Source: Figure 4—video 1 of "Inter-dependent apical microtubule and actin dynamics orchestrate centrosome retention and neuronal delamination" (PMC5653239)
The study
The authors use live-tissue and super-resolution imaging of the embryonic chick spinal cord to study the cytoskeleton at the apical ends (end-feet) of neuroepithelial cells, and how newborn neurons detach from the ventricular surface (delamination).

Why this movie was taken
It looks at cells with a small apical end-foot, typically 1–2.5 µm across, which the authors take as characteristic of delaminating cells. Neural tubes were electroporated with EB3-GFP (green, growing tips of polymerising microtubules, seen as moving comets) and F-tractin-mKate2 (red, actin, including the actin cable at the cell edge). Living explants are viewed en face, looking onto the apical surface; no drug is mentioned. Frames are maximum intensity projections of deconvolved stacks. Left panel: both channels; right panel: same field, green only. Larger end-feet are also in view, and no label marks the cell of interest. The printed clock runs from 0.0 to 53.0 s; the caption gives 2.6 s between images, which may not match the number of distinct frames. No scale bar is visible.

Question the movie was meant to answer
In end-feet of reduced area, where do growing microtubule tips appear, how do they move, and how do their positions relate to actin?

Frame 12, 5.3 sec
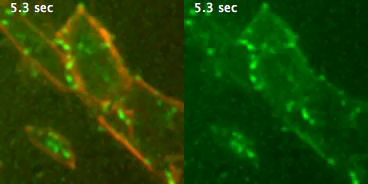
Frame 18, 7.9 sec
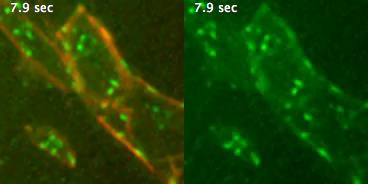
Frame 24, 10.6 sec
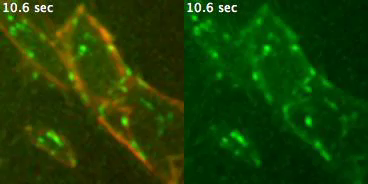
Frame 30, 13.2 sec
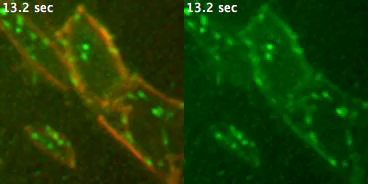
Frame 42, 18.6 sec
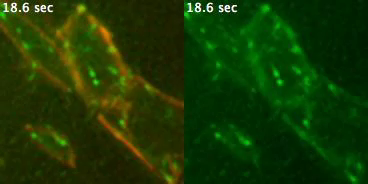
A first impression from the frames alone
EB3 comets run both ways beside one actin cable, implying antiparallel microtubules along the end-foot border. The frames show EB3 advancing along this cable away from the central end-foot (about 7.9-15.9 s), while other EB3 steps back toward it (from about 10.6 s, most clearly 23.8-39.8 s). EB3 marks plus ends, so opposite runs imply microtubules of opposite polarity beside one cable. Inference: peripheral microtubules may bend at the cortex in both directions from a central source, forming a rim aligned with the junctional actin, or some may be nucleated at the border. Either would be a circumferential array rather than simple radial spokes. Successive new ends and a second cell sharing the border remain alternatives.

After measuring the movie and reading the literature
Microtubule tips grow both ways along one border
In living chick spinal cord, growing microtubule tips run in both directions along one actin-rich cell border (one outward and two inward runs in this movie), probably because microtubules reaching the edge can turn either way, although no tip was seen arriving at this border from the cell's middle.

EB3 marks growing microtubule ends, so opposite runs beside one cable would mean microtubules of both polarities there. Two things first speak against a strong reading. The outward direction rests on one comet that does not pass a time-shuffle test (p = 0.17), and none of the three runs on this cable could be clearly traced to an arrival from the cell interior.

Still, the opposite movement is there. The movie holds 21 distinct images about 2.65 s apart. Along the straightened cable one comet moves away from the central end-foot between 7.9 and 18.6 s, in even steps from 61 to 101 px. One run moves back at 5.3-15.9 s and another at 26.5-39.8 s. Inward motion beats shuffled images (p = 0.004). Speeds are about 0.15-0.20 µm/s using the Fig 4A scale bar. The outward comet's tail lies on the opposite side from that of the first inward comet. Drift is too small to matter.

The comets mainly move apart, outward on the far part and inward on the near part, overlapping for at most about 0.6 µm. Antiparallel microtubules side by side are therefore not shown. A second actin strand meets the cable, so some inward traffic could belong to a neighbouring sliver or depth.

In Figure 2 video 2, one isolated labelled end-foot has comets running both ways on one border, with leftward linking clearly and rightward linking just at the shuffle threshold. A second labelled cell is not needed there. Video 4 shows both directions by eye, but its leftward run fails the linking test.

The authors' model accounts for this most simply: microtubules radiate from the centrosome, meet the rim and turn. Fig 2C even draws tracks going to opposite ends of one border. An origin test found interior arrivals for 2 of 2 starts in video 4, 2 of 9 in video 2 and 0 of 3 here. That weakens the account for this cable to about 60%, because arrivals may be missed in depth or between images, or because some tips start at the border. No centrosome or minus-end marker lets the movie choose.

The source text retrieved never states direction along the cable. EB1 comets zipping along borders (PMC5093320) and antiparallel dynamic microtubules in epithelial cells (PMC5339884) are known from Drosophila. What remains is a small addition: three runs on one cable, and one isolated cell, showing both directions explicitly. Faster volumetric EB3 imaging with centrosome and membrane labels would decide where the border tips begin.

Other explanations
1) Two cells or depths explain this cable: about 15%. For: an oblique actin strand meets the cable near s = 45-50, enclosing a sliver beside most of the inward path, and the inward comet sits 3-4 px to its side at k4-5; frames are maximum projections of 5-8 sections 0.5 µm apart. Against: an isolated labelled end-foot shows both directions; inward run 1 starts beyond the strand. Cannot be settled without a membrane marker.
2) Nucleation or anchoring at the border: about 12%. For: 0 of 3 clear interior arrivals here and most starts in video 2 lie on the border; two comets separate from about one place at k3-4. Against: arrival in depth or between images looks the same; 4 of 14 starts do come from inside; no nucleation marker.
3) Unrelated appearing tips linked by chance: about 10%, mainly for the outward direction. For: 2.65 s sampling, one comet, p = 0.11-0.17, linking only equal to the null threshold. Against: even steps, reversed tail shape, repetition in video 2.
4) Drift, bleed-through or display artefact: under 1%; opposite motions occur in the same images. Other: remainder.

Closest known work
Nearest: PMC5653239 (source; passages and figures opened): same tissue and marker, comets bend and run along the cable, Fig 2C drawing opposite ends of one border. Left as new: only an explicit kymograph showing both directions within the same few seconds on one cable (3 runs), and its repeat in one isolated cell.
PMC5093320 (passages opened): EB1 comets zip along or stop at Drosophila epidermal borders by angle; same kind of mechanism, no opposite runs on one border in the passages retrieved.
PMC5339884 (passages opened): antiparallel bundles of dynamic microtubules in Drosophila dorsal epidermis; same polarity result, but in the cell body, not along a junctional cable.
PMC4357431 (passages opened): cortical EB3 comets in polarised MDCK cells; no direction.
PMC6514414 (passages opened): C. elegans epidermis, growth towards junctions, no preferred direction in seam cells.
PMC8995095 (passages opened): chick end-foot protrusions, mostly one-way EB3.

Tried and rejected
Against my reading: (a) origin test, 0 of 3 clear interior arrivals at this cable, 4 of 14 over three movies, one of these by eye; the printed list was cut off before the last video 4 start; (b) outward motion not significant, p = 0.17 and 0.11, and linking equal to null threshold; (c) video 4 leftward run, 4 linked points, below null; rightward 21 against null threshold 20; (d) video 2 rightward 16 against threshold 16, and upper-left border leftward 4 against 4, both only equal; (e) tail asymmetry mixed in inward run 2.
Rejected: repeated frames (only 21 distinct images used); drift; linking s = 35 at k3 to 51.5 at k4 as outward (16.5 px step, too large beside the others, but not excluded); late faint signals after 40 s.

